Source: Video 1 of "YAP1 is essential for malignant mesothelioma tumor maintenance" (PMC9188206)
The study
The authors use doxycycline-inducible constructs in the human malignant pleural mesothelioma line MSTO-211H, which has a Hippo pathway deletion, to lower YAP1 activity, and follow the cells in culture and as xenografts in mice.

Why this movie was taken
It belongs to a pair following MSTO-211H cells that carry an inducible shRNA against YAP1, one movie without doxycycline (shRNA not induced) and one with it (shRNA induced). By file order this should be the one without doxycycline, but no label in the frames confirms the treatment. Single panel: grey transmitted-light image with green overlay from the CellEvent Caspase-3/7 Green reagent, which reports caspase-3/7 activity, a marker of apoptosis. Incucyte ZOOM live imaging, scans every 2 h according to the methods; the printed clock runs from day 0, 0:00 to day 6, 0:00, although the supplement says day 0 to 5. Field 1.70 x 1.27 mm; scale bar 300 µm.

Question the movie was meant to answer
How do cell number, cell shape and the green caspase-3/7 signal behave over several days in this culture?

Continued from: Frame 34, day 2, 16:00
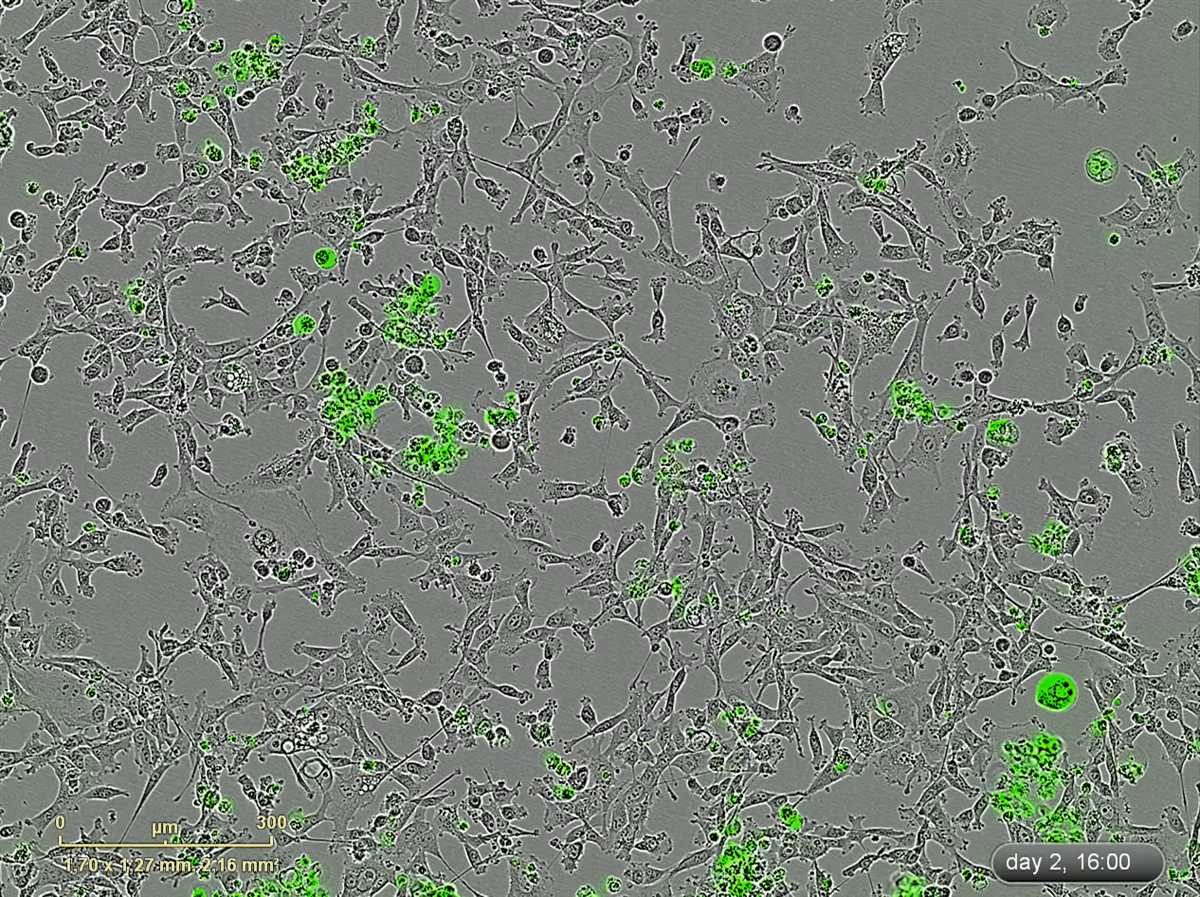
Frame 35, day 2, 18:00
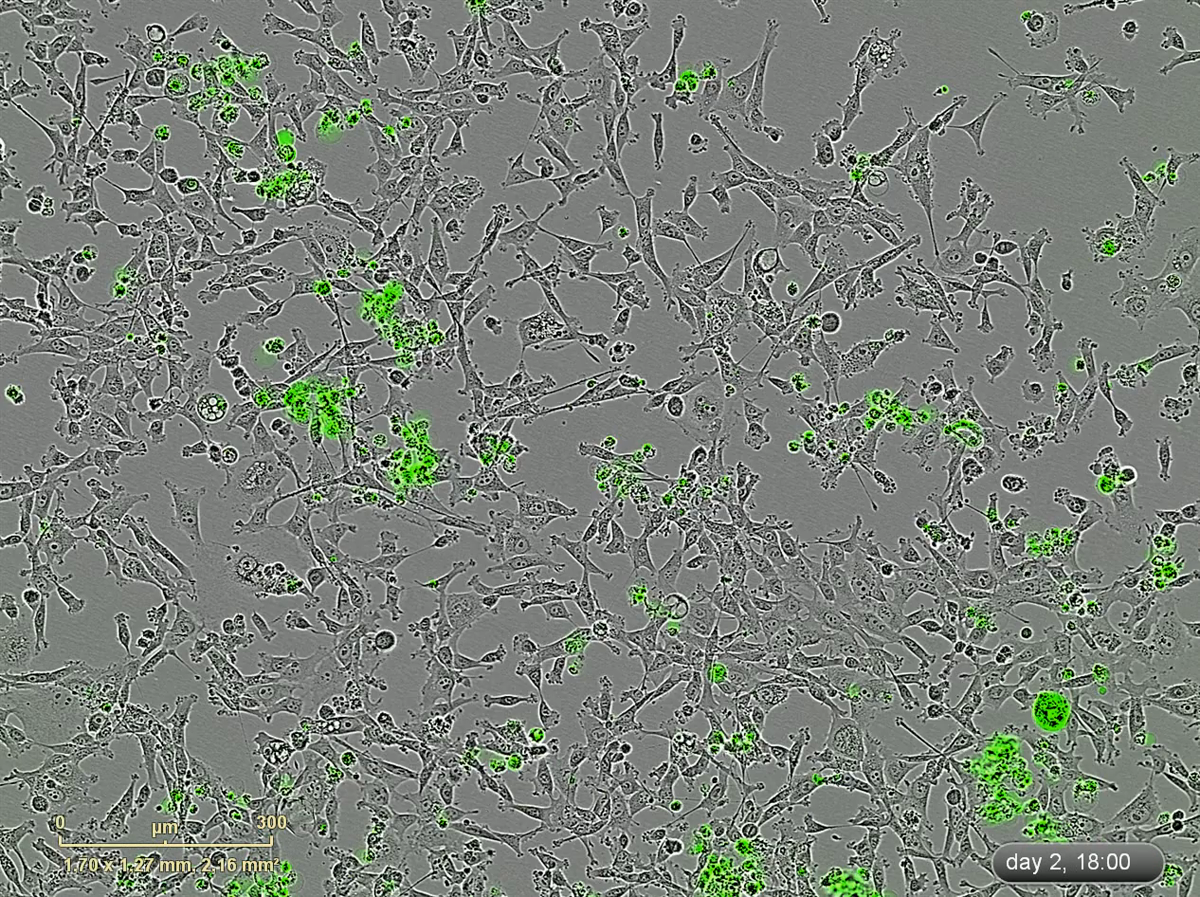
The mesothelioma cells keep crawling and reshaping within their network, with no new burst of executioner caspase activity among the attached cells. Near the top centre, a broad polygonal cell has probably drawn out into a long process-bearing shape, and spindles near the centre lie stretched alongside one another, as expected from actin protrusion and shifting adhesions. The lower-centre patch remains densely packed and mostly caspase-negative.

Broad attached cells and the central heaps shift by similar amounts, so this interval's heap movement is probably largely field displacement rather than traction. The heaps still reshape slightly.

The ballooned positive cell at upper right is no longer in place. It has probably floated away or lysed, and its loss weakens my inference that one cell swelled before activating caspase. Several round corpses now have a glow offset from their outlines, again as expected of loose cells moving between exposures. The large positive cell at lower right stays intact and bright.

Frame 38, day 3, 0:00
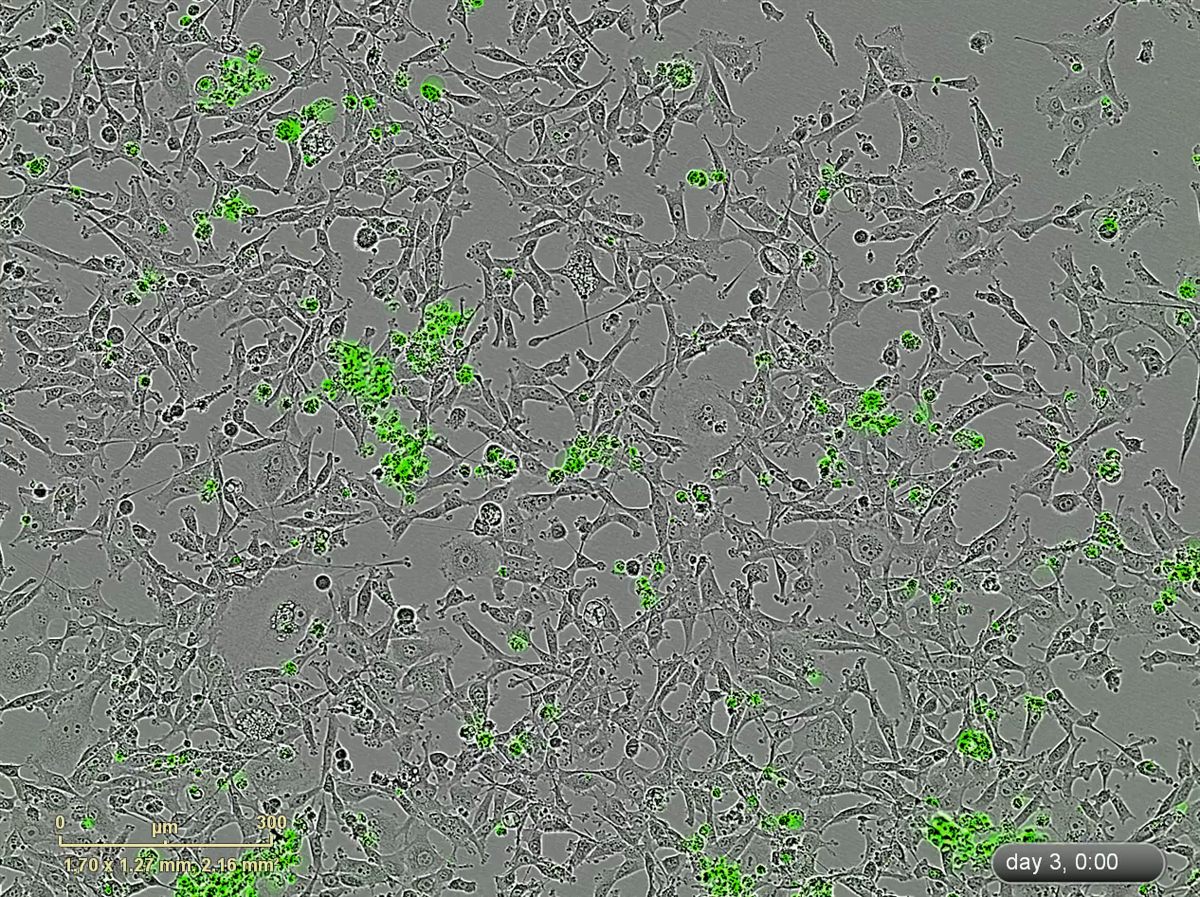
The adherent mesothelioma cells continue to thicken their network faster than death thins it: flattened polygons and spindles now pack the left and lower areas, while bare substrate persists mainly at upper right. Division probably drives this, with migration filling gaps locally.

A heavily vacuolated cell near the centre seems to crawl about 95 µm in 6 h while a broad neighbour hardly moves. It stays attached, extends processes and remains largely caspase-negative, so vacuolation here does not commit a cell to prompt apoptosis. It may reflect fluid uptake, engulfment or tolerated stress.

The three central caspase-3/7-positive heaps shift separately and close into a nearly continuous chain. Their relative motion restores traction by crawling cells as a likely cause, although loose corpses may also drift.

The big, round positive cell at lower right stays intact through 22:00; by 0:00 a smaller, irregular positive body lies near its place. It has probably collapsed after losing membrane integrity, unless it floated away.

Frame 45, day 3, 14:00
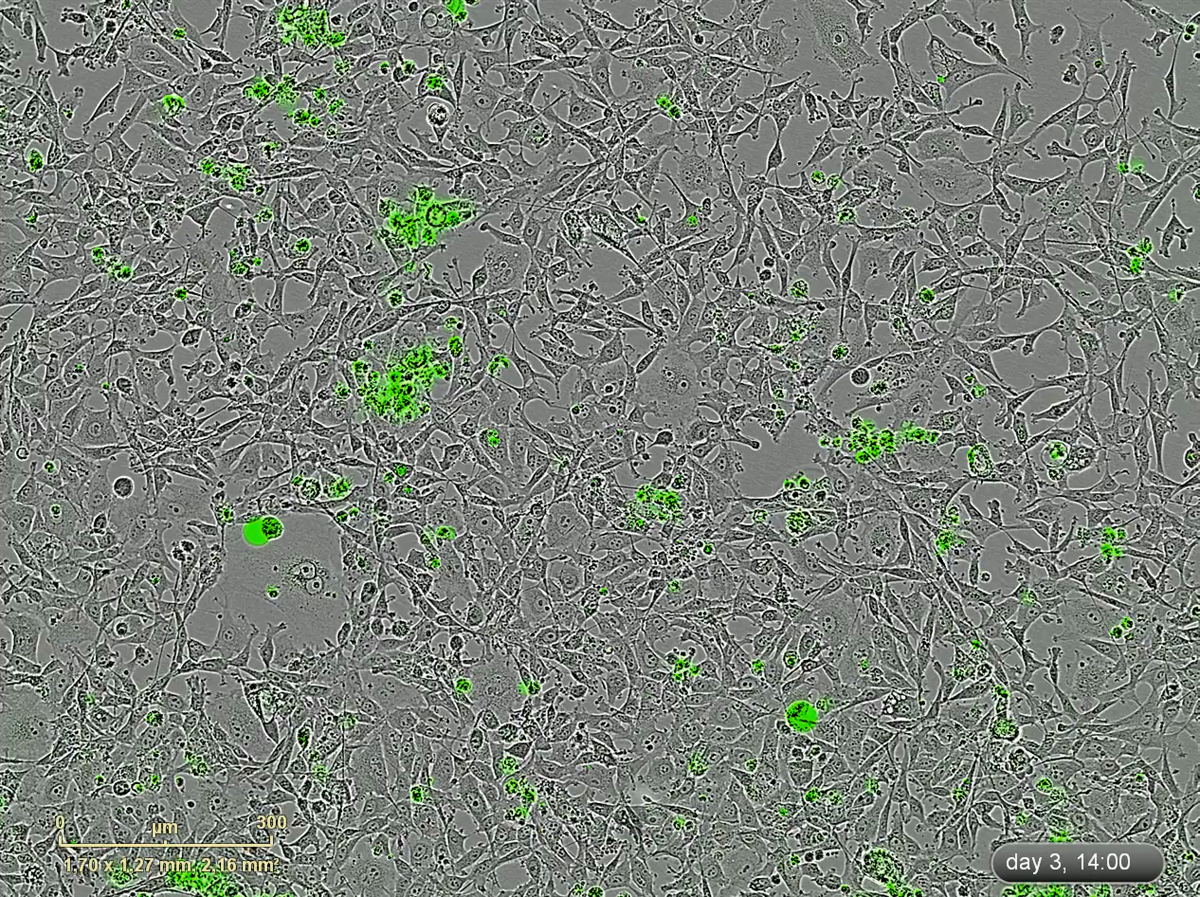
The mesothelioma cells are expanding toward confluence, still without widespread executioner caspase activation in the adherent layer. Flattened spindles and polygons now occupy much of the formerly bare upper right, leaving small gaps. Division probably supplies most of the new cells and migration carries them into the open space. Caspase-3/7 signal stays in scattered round cells and heaps, so the positive fraction is probably falling, although corpses leaving at the lower edge also contribute.

The central chain of corpses compacts by 6:00, then appears as two heaps by 10:00, roughly 240 µm apart at 14:00. Crawling cells beneath probably pull it apart, though drift could help.

The vacuolated cell near the centre remains attached and mostly negative, which strengthens the case that it tolerates its vacuoles. Beside the giant flat cell at left, a round positive cell appears by 12:00; its offset glow changes sides by 14:00, favouring a loose, swaying corpse over leakage.

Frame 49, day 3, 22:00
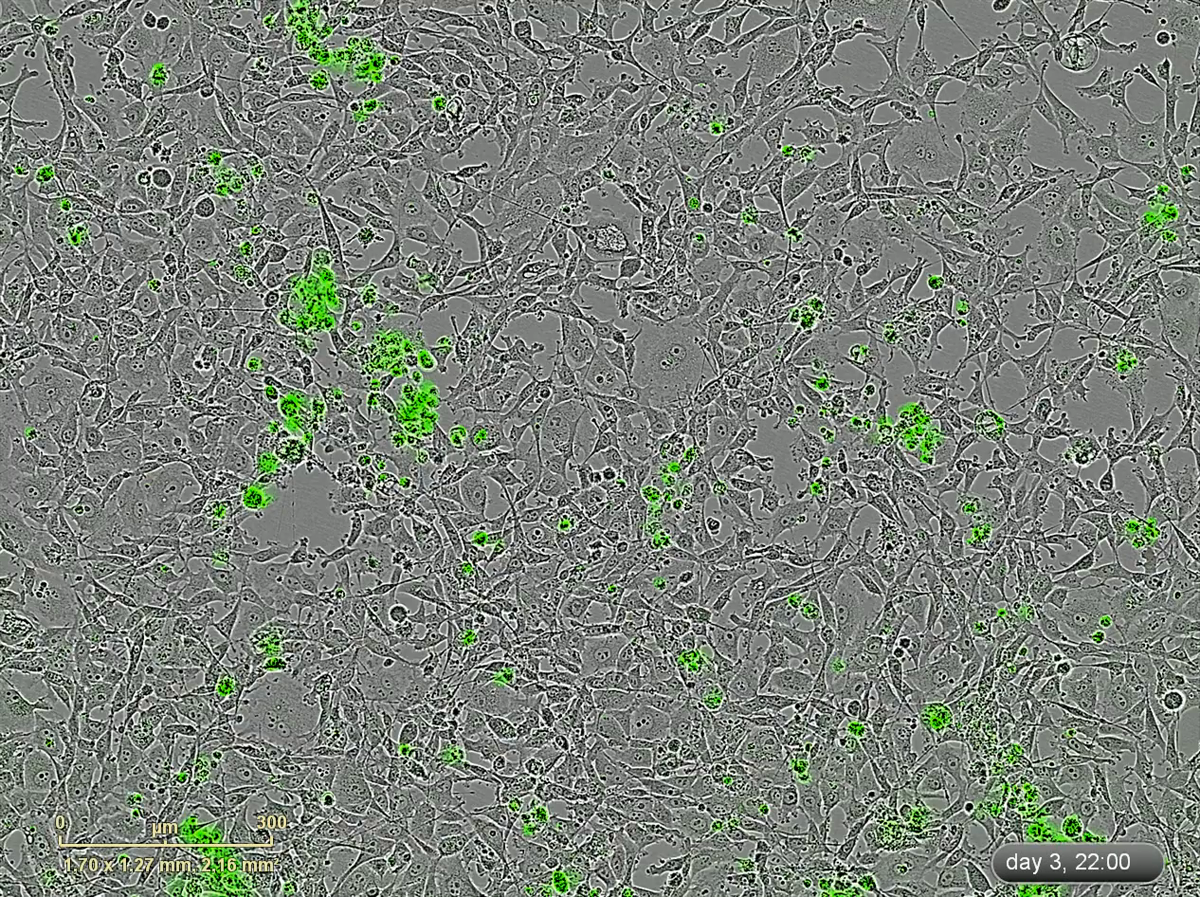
The giant flat cell at left gives up its attachment, and its neighbours start to reclaim the space. Two round, nucleus-like bodies are visible in it through about 18:00, so it may be binucleate, but by 20:00 only smooth substrate with bare scratch lines remains beneath a crescent of rounded cells and corpses. It probably lost adhesions and retracted into that rim or floated off. Its broad cytoplasm stays caspase-negative beforehand, although one small positive body sits beside the nuclei and moves with them from at least 14:00 to 18:00, perhaps a stuck or engulfed corpse. A foamy round body in the crescent at 20:00 and 22:00 is only weakly positive and could be the giant cell's remains. By 22:00 the gap is smaller, probably because bordering cells crawl inward, too fast for division alone.

The round positive corpse beside it keeps switching the side of its glow, again favouring motion over leakage. The lower central heap divides while the upper one moves closer, so corpse heaps both split and reassemble.

Among the attached cells at left, a smooth, caspase-negative round pair appears at 16:00 and is gone by 18:00. Division followed by re-spreading fits, although loose cells could do the same. Most spread cells stay negative.

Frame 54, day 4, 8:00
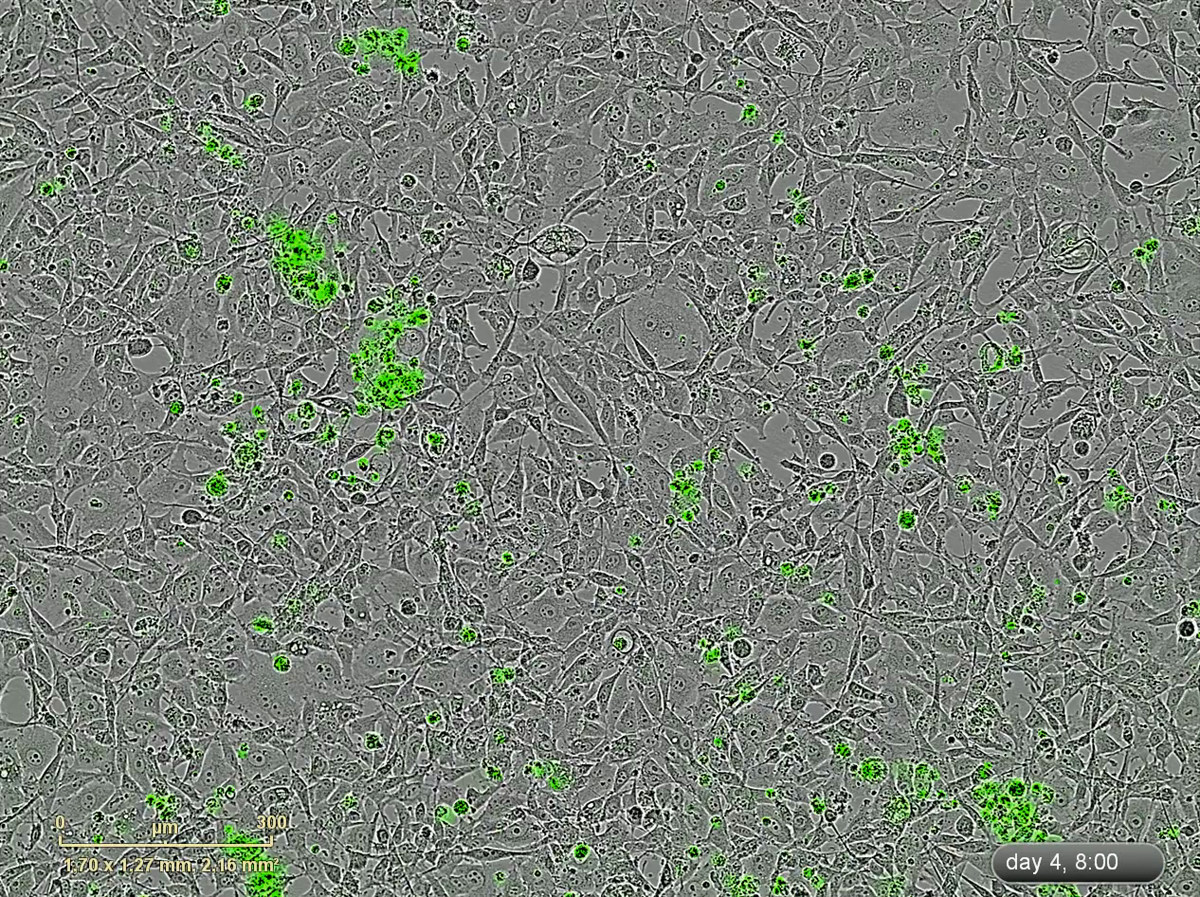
The mesothelioma cells complete the repair begun after the giant cell's loss. The bare patch at left, still about 140 µm across at 22:00, is mostly covered by 0:00 and essentially closed by 2:00. Bordering cells probably flattened and crawled into it, since free edges favour protrusion; division alone could not fill it so fast. Other gaps, including those at upper right and beside the central giant cell, shrink more gradually, as continued proliferation plus migration would predict. That second giant cell remains attached, so giant size alone does not predict imminent detachment.

At the healed site a foamy round body from the crescent appears to activate executioner caspases: weakly positive at 22:00 and 0:00, it is a bright, rounded body at 2:00, then looser and dimmer through 6:00. This may be the retracted giant cell or a neighbour; if so, caspase activity followed detachment. The paired lower corpse heaps fuse by 0:00 and stay joined, while a loose, strongly positive body beside the upper heap at 4:00 has probably joined it by 8:00, which is regrouping of dead material.

The vacuolated cell near the centre draws out into a lens shape with long processes, still largely negative. Most of the now nearly confluent layer remains caspase-negative, so crowding has not yet triggered widespread apoptosis.

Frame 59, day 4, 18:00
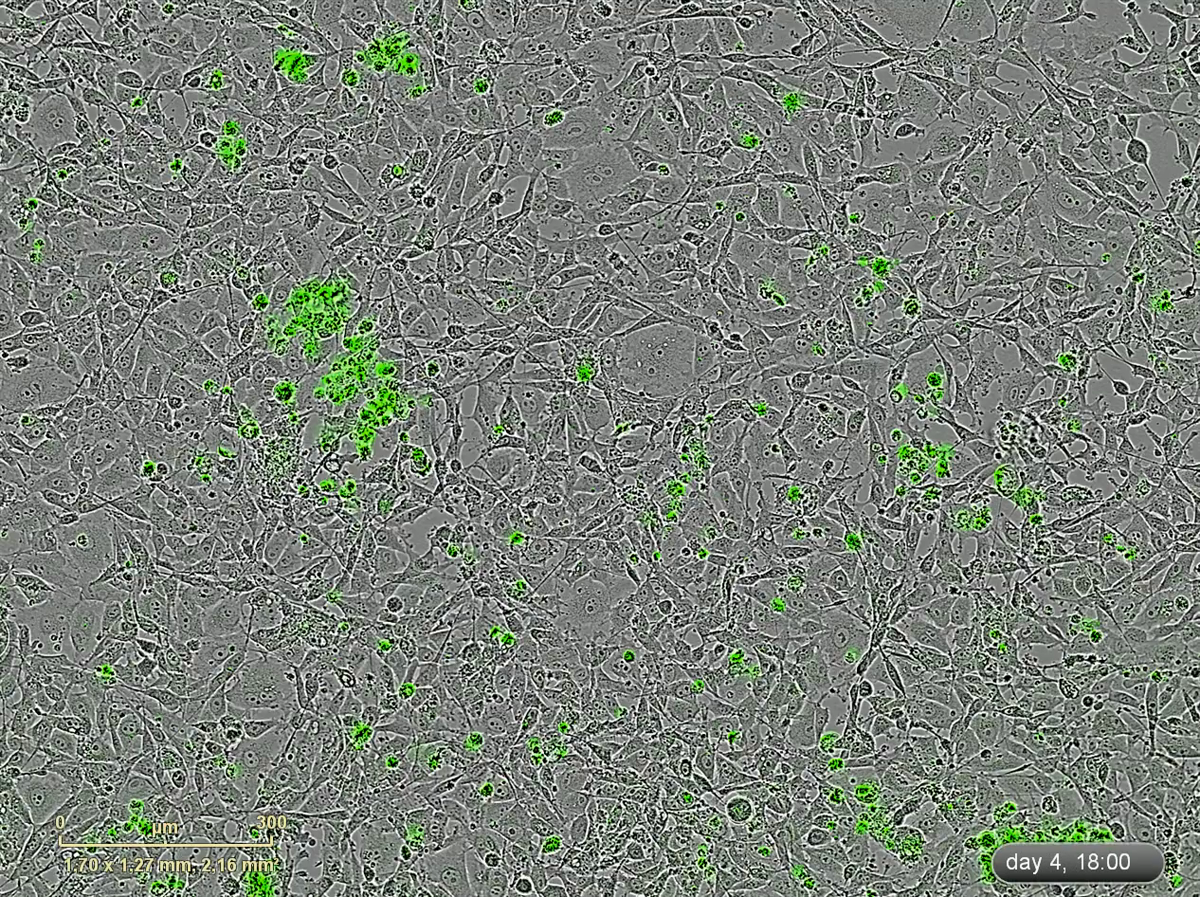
The vacuolated cell near the centre, which I had taken as tolerating its vacuoles, probably fails in this interval. It retracts from a lens into a round, foamy body by 10:00, breaks into a looser patch by 12:00, and is hard to find at that spot by 18:00. It is caspase-negative while it rounds up. At 12:00 a small positive body lies on the patch, and from 16:00 a foamy body with a bright positive core sits roughly 90 µm away. These could be its remains or separate corpses, so collapse began without detectable executioner caspase activity, but a caspase-positive end cannot be excluded. My tolerance reading therefore holds for days, not indefinitely. A second granular, mostly negative cell, below the corpse heaps, stays attached and spreads out instead, so outcomes differ.

The lower heap splits in two by 12:00, then both halves and the upper heap converge into a nearly continuous chain by 18:00. A positive clump in the lower left appears within one scan at 12:00 and persists at reduced size, consistent with a corpse settling or rapid local activation.

The adherent layer stays dense and mostly negative, with small gaps persisting at upper right; the central giant cell remains spread.

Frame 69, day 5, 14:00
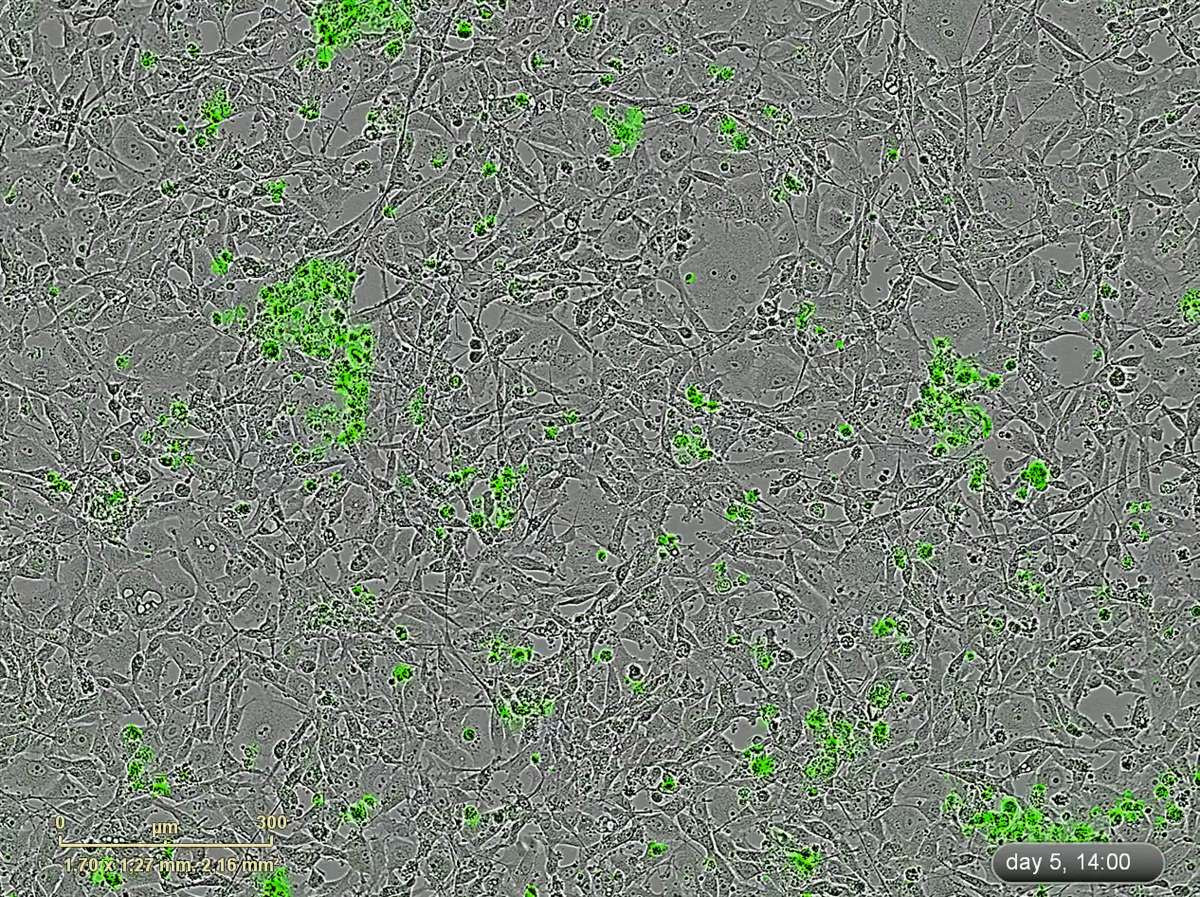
The mesothelioma layer seems to be approaching a plateau while dead material accumulates. Smooth bare substrate is scarcest around day 5, 0:00, at about 0.1% of the field, and then stops shrinking: gaps near the upper right partly fill, but others remain or open at the right. Proliferation may now be nearly balanced by loss, rearrangement and possibly medium exhaustion. Many attached cells are slender spindles, and most remain caspase-negative.

Over the same hours the caspase-3/7-positive area grows from about 2.5% to 3.5% of the field, after changing little for two days, and separate positive bodies become more numerous. Since cover no longer grows, new deaths probably now outpace the loss of old corpses, although retained dye and corpses settling into the field also contribute. The rise is scattered, without a wave of apoptosis.

The central giant cell stays spread as it moves about 150 µm up and right, while the corpse chain at left hardly shifts. That points to its own crawling or to being pulled by neighbours rather than to field drift. The central heaps separate at 22:00, rejoin by 0:00 and stay joined; two clumps at the top merge; scattered positive bodies at right draw into a mound by 10:00. A bright positive body seen at upper centre from 8:00 may be a settled corpse.

